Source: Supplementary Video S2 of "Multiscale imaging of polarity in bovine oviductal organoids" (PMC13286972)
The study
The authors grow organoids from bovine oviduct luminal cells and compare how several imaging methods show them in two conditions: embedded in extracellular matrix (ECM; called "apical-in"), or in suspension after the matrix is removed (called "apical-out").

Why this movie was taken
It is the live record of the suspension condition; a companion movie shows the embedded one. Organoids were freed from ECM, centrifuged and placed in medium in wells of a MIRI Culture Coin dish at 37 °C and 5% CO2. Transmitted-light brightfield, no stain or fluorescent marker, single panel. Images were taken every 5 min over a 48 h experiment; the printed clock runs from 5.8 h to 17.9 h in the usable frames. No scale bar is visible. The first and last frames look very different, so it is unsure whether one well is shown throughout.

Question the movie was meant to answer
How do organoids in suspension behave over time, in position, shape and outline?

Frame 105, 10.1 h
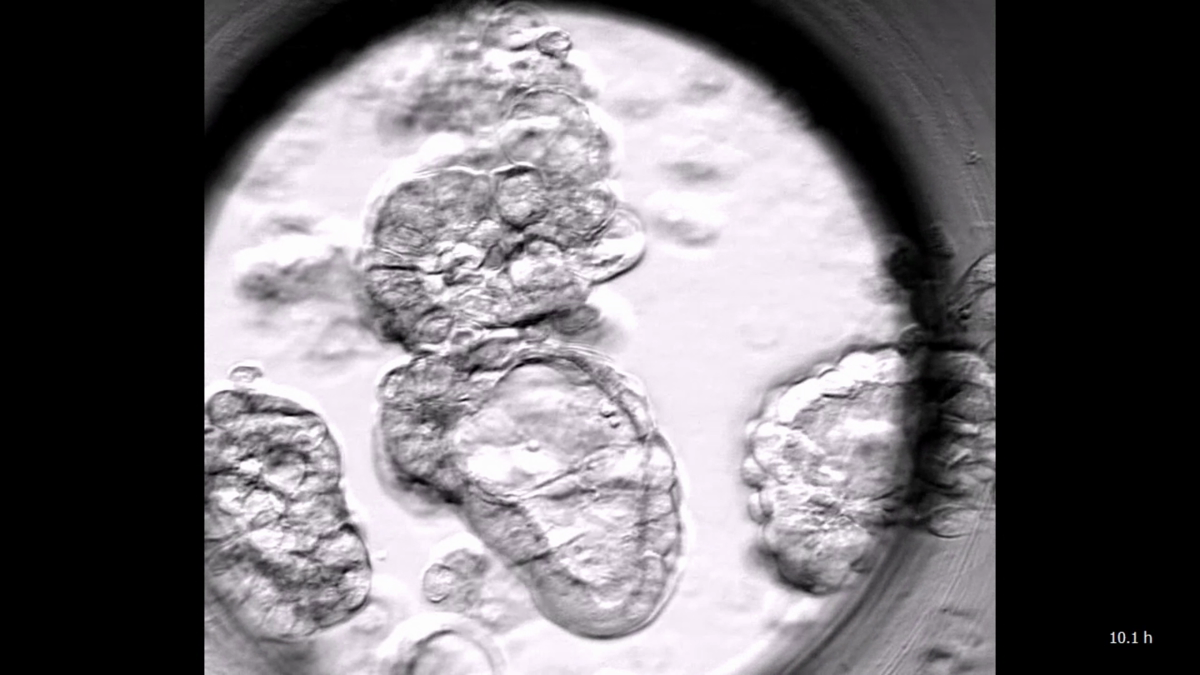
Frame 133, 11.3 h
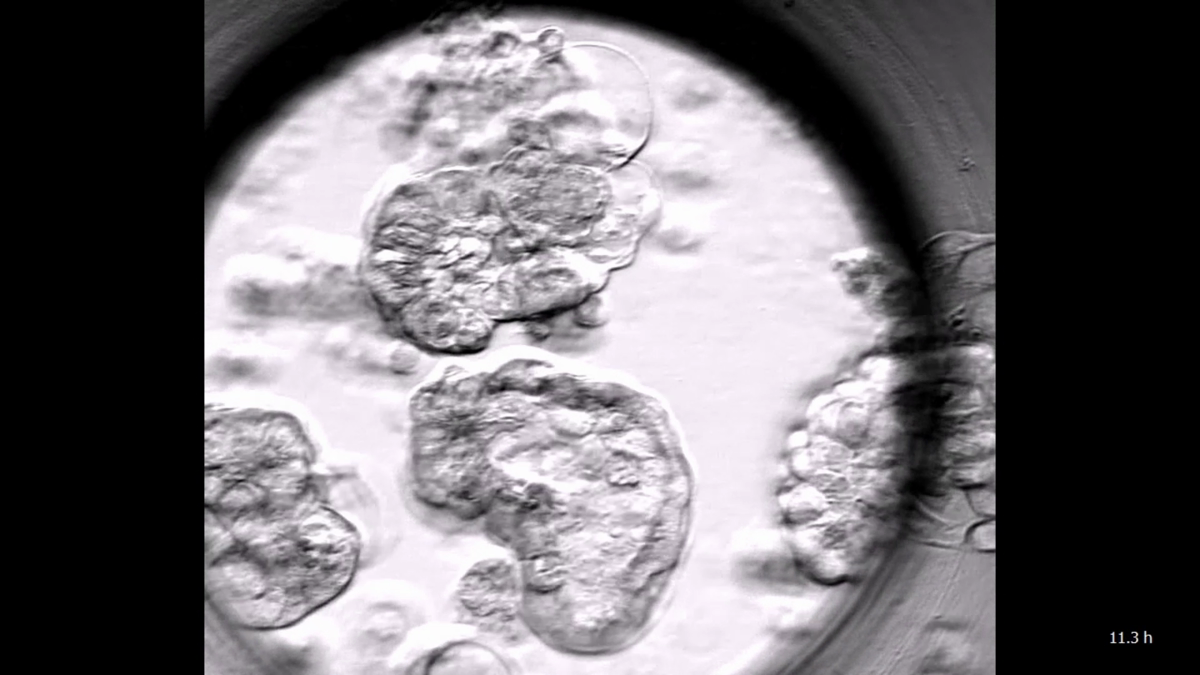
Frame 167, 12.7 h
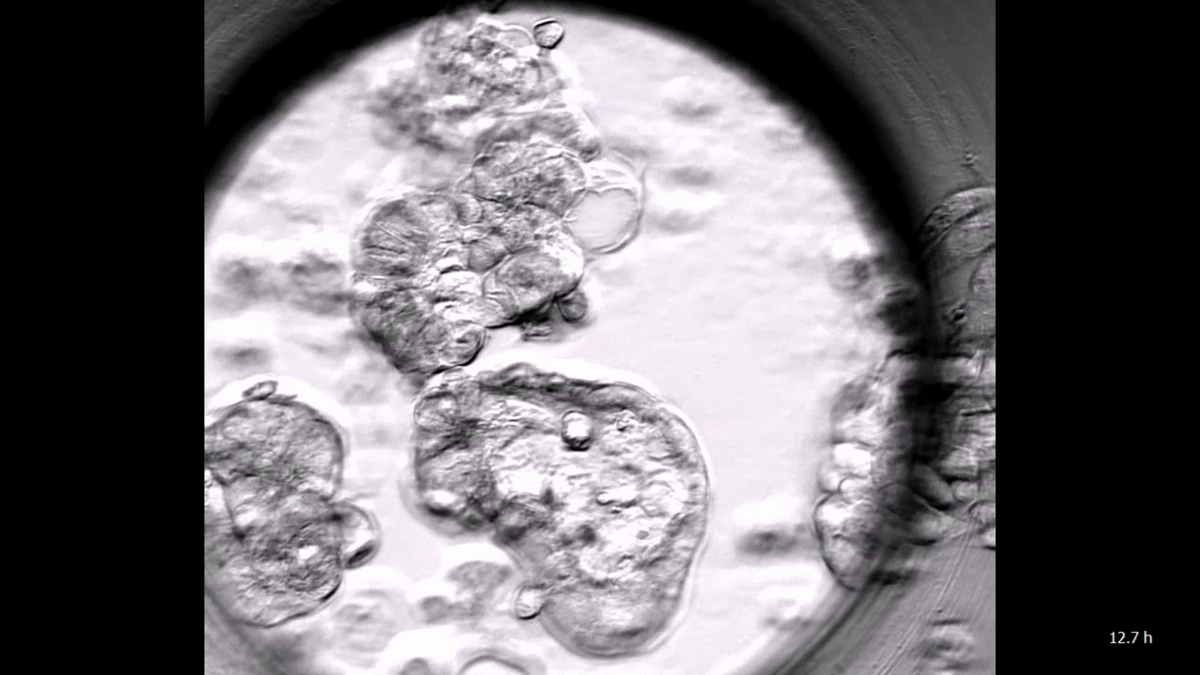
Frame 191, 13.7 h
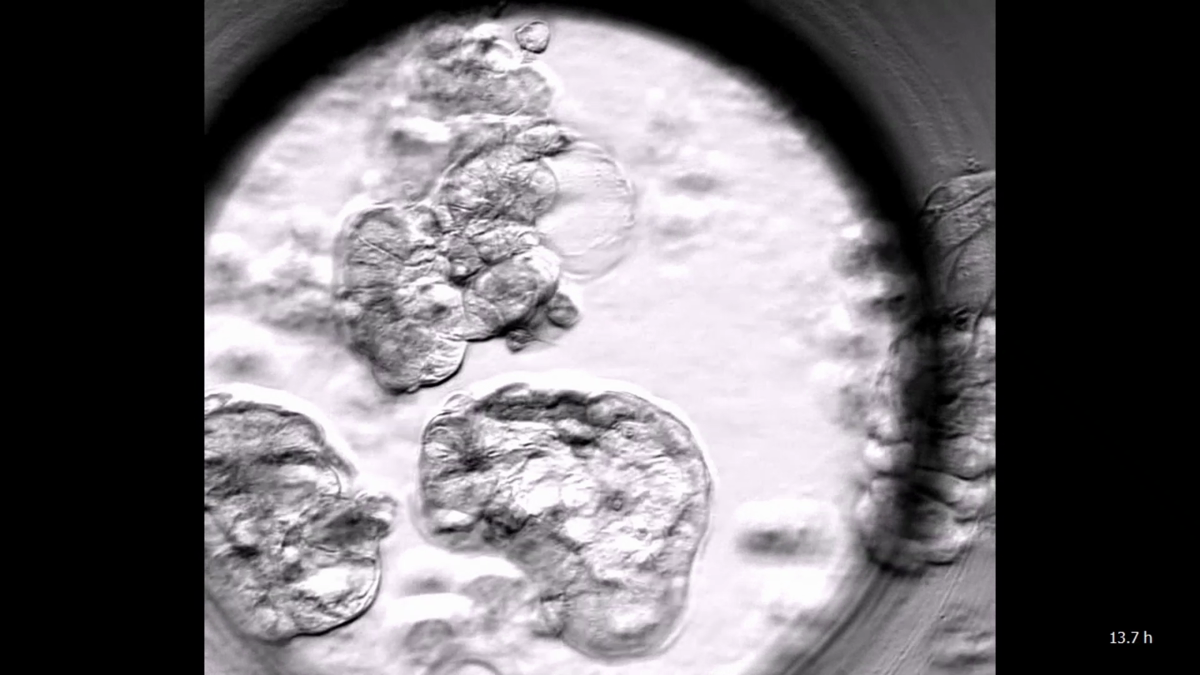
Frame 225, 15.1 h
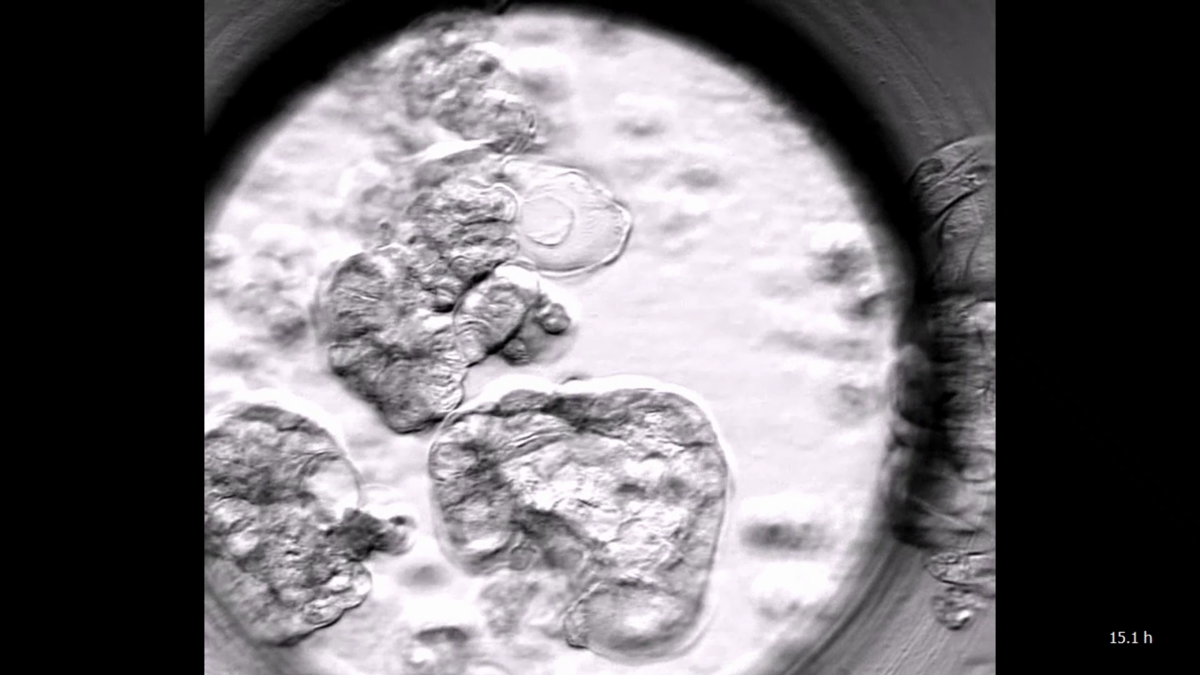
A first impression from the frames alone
Sawtooth collapse and refill whose quick losses become rarer and then stop. Seen: the inflated cyst loses volume quickly near 10.0 h, again at 11.1-11.5 h and again at 13.6-13.9 h. Each loss is followed by slow regrowth, and no further quick loss is visible to 17.9 h (50 min after 16.5 h are unrecorded). The quiet stretches lengthen from about 1 h to about 2 h to about 4 h. Established: pressure can transiently open junctions in fluid-filled cysts. Inference: lengthening intervals would fit either stronger resealing or fading secretion. Late in the movie the cyst fills slowly and then holds its volume, which hints at a change of state rather than a fixed oscillator. Three events are few.

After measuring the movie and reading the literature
Floating oviduct cyst suddenly shrinks and slowly refills
One floating cow-oviduct cyst abruptly lost about a fifth to a quarter of its outline area three times in 12 hours and slowly regrew after each, but three events in one cyst do not show that the losses were becoming rarer or had stopped.

What cannot be tested comes first. There is no volume, dye, pressure or inhibitor data, and only 5.8-17.9 h of a 48 h record, so the cause is open and the trend cannot be settled.

What is seen is a sawtooth in one cyst. In 3 of 3 claimed events the outline shrinks abruptly while the wall thickens and wrinkles, then regrows smoothly. By hand outline the losses are 26% in one 5-min step at 10.0 h, 20% in two steps between 11.1 and 11.6 h, and 25% over 15 min from 13.6 h. The automatic outline finds the second and third but not the first, where it stuck to a neighbour. Wall wrinkling argues against rolling or defocus alone. Fluid loss and refill is the natural reading; leak and contraction cannot be told apart.

The trend, losses becoming rarer and stopping, is not established. The reader began at frame 98, but the same cyst is in view from 5.8 h with no visible quick loss until 10.0 h. The quiet stretches are at least 4.2 h, then about 1.1, 2.1 and at least 4.0 h: a cluster between two long quiet periods. Three spacings rise in order by chance one time in six. Clock times 16.0-16.5 and 16.5-17.3 h are missing.

The cyst also does not hold its volume at the end; it is still growing. My two measures disagree on the rest. By hand, refill speeds up over the cycles (4.3, 6.2, 7.3 thousand px² per hour) and the cyst at 16.0 h reaches the size that preceded losses 2 and 3. By automatic outline, refill is slightly slower in the third cycle than the second and that size is not reached at 16.0 h. Neither better sealing nor fading secretion is therefore shown or excluded, and a 7% scale doubt after frame 247 exceeds the difference.

Two other structures in the well lose size quickly, 6 times by eye. Two of these fall close to losses 2 and 3 of the large cyst, so a shared disturbance is not ruled out; the other four stand alone. The embedded movie shows no gross collapse by eye, but measuring it failed.

The source already states 'periodic expansion and contraction' of suspended organoids, and repeated collapse and refill is known in blastocysts and Hydra. What is left as new is only the numbers for one cyst.

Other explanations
1. Rolling or refocusing that looks like volume loss. For: the cyst rolls near 8.8 h and shifts during the losses; no z data. Against: wall thickens and wrinkles with each loss, regrowth is smooth. ~0.10; may contribute to the sizes.
2. Active contraction as trigger rather than passive leak. For: stepwise losses 2 and 3. Against: nothing seen can separate them. ~0.35 as trigger, untested.
3. Late change of state (better sealing). For: by hand, the cyst at 16.0 h (63.1k) matches the size at which losses 2 and 3 began (64.0k, 63.95k) and ended at 66.2k with no recorded loss. Against: by automatic outline it had not reached that size at 16.0 h (68.4k against 77.0k and 72.7k); loss 1 began at 80.2k, so there was no fixed threshold; ±7% scale doubt; 16.0-16.5 and 16.5-17.3 h missing; area is flat across the gap (63.1k to 63.5k by hand) where steady filling would add ~7k, so a small hidden loss is possible; a quiet spell of ≥4.2 h also preceded loss 1. ~0.08.
4. Fading secretion. For: automatic rate 5.2 to 4.6k/h from cycle 2 to 3, slowing within cycle 3. Against: hand rates rise over cycles; still growing at the end. Not excluded, ~0.10.
5. Shared disturbance (handling, cooling, medium, stage). For: 2 of the large cyst's 3 losses have another structure dropping at about the same time (lower-left organoid at frames 130-132 with loss 2; upper cyst at frames 192-198 with loss 3). Against: the other 4 of 6 neighbour losses (8.4-8.6, 12.3-12.6, 14.6-14.8, 15.5-15.6 h) have no large-cyst loss. ~0.12.

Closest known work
Nearest opened: PMC6334947 (passages; human thawed blastocysts): 5-min time-lapse of repeated contraction and re-expansion measured by cross-sectional area. Same behaviour in an epithelial cyst; differs in tissue; no interval trend in passages read.
PMC12286253 (opened, passages; Hydra review): steady osmotic inflation ended by bursts, then after ~18 h smaller, more frequent releases. Same sawtooth; differs in animal and in direction of change.
PMC13286972 (opened; source): states periodic expansion and contraction in this movie, without numbers.
PMC11999871 (opened, passages): lumen volume and crypt shape in intestinal organoids; no spontaneous sawtooth in passages read. It cites Tallapragada et al. (PMC8419000, not opened), 'Inflation-collapse dynamics...', by title the nearest organoid precedent.
PMC12238380 (opened, passages): lumen fusion; collapse only on injection in epiblast.
PMC13190940 (not opened, abstract): bovine oviduct organoid secretion.
Left as new: only the numbers for one cyst (loss sizes, refill rates). The behaviour itself is stated in the source.

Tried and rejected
Automatic outline, frames 100-126: stuck to the upper cluster; two restarts gave different areas (102: 62.3k forward, 66.6k backward; 128: 66.1k and 69.8k against 77.0k in the first pass), so it is not used for loss 1. Rim fit for scale: unreliable (343 to 382 px before the crop change), rough bound only. Video1 size trace: placed on background, then crashed; discarded. Chance simulation: crashed in the same call; replaced by arithmetic. Kymographs: steps near frames 100, 130, 191; none in the right edge before frame 72. Neighbour losses: counted by eye, not segmented.

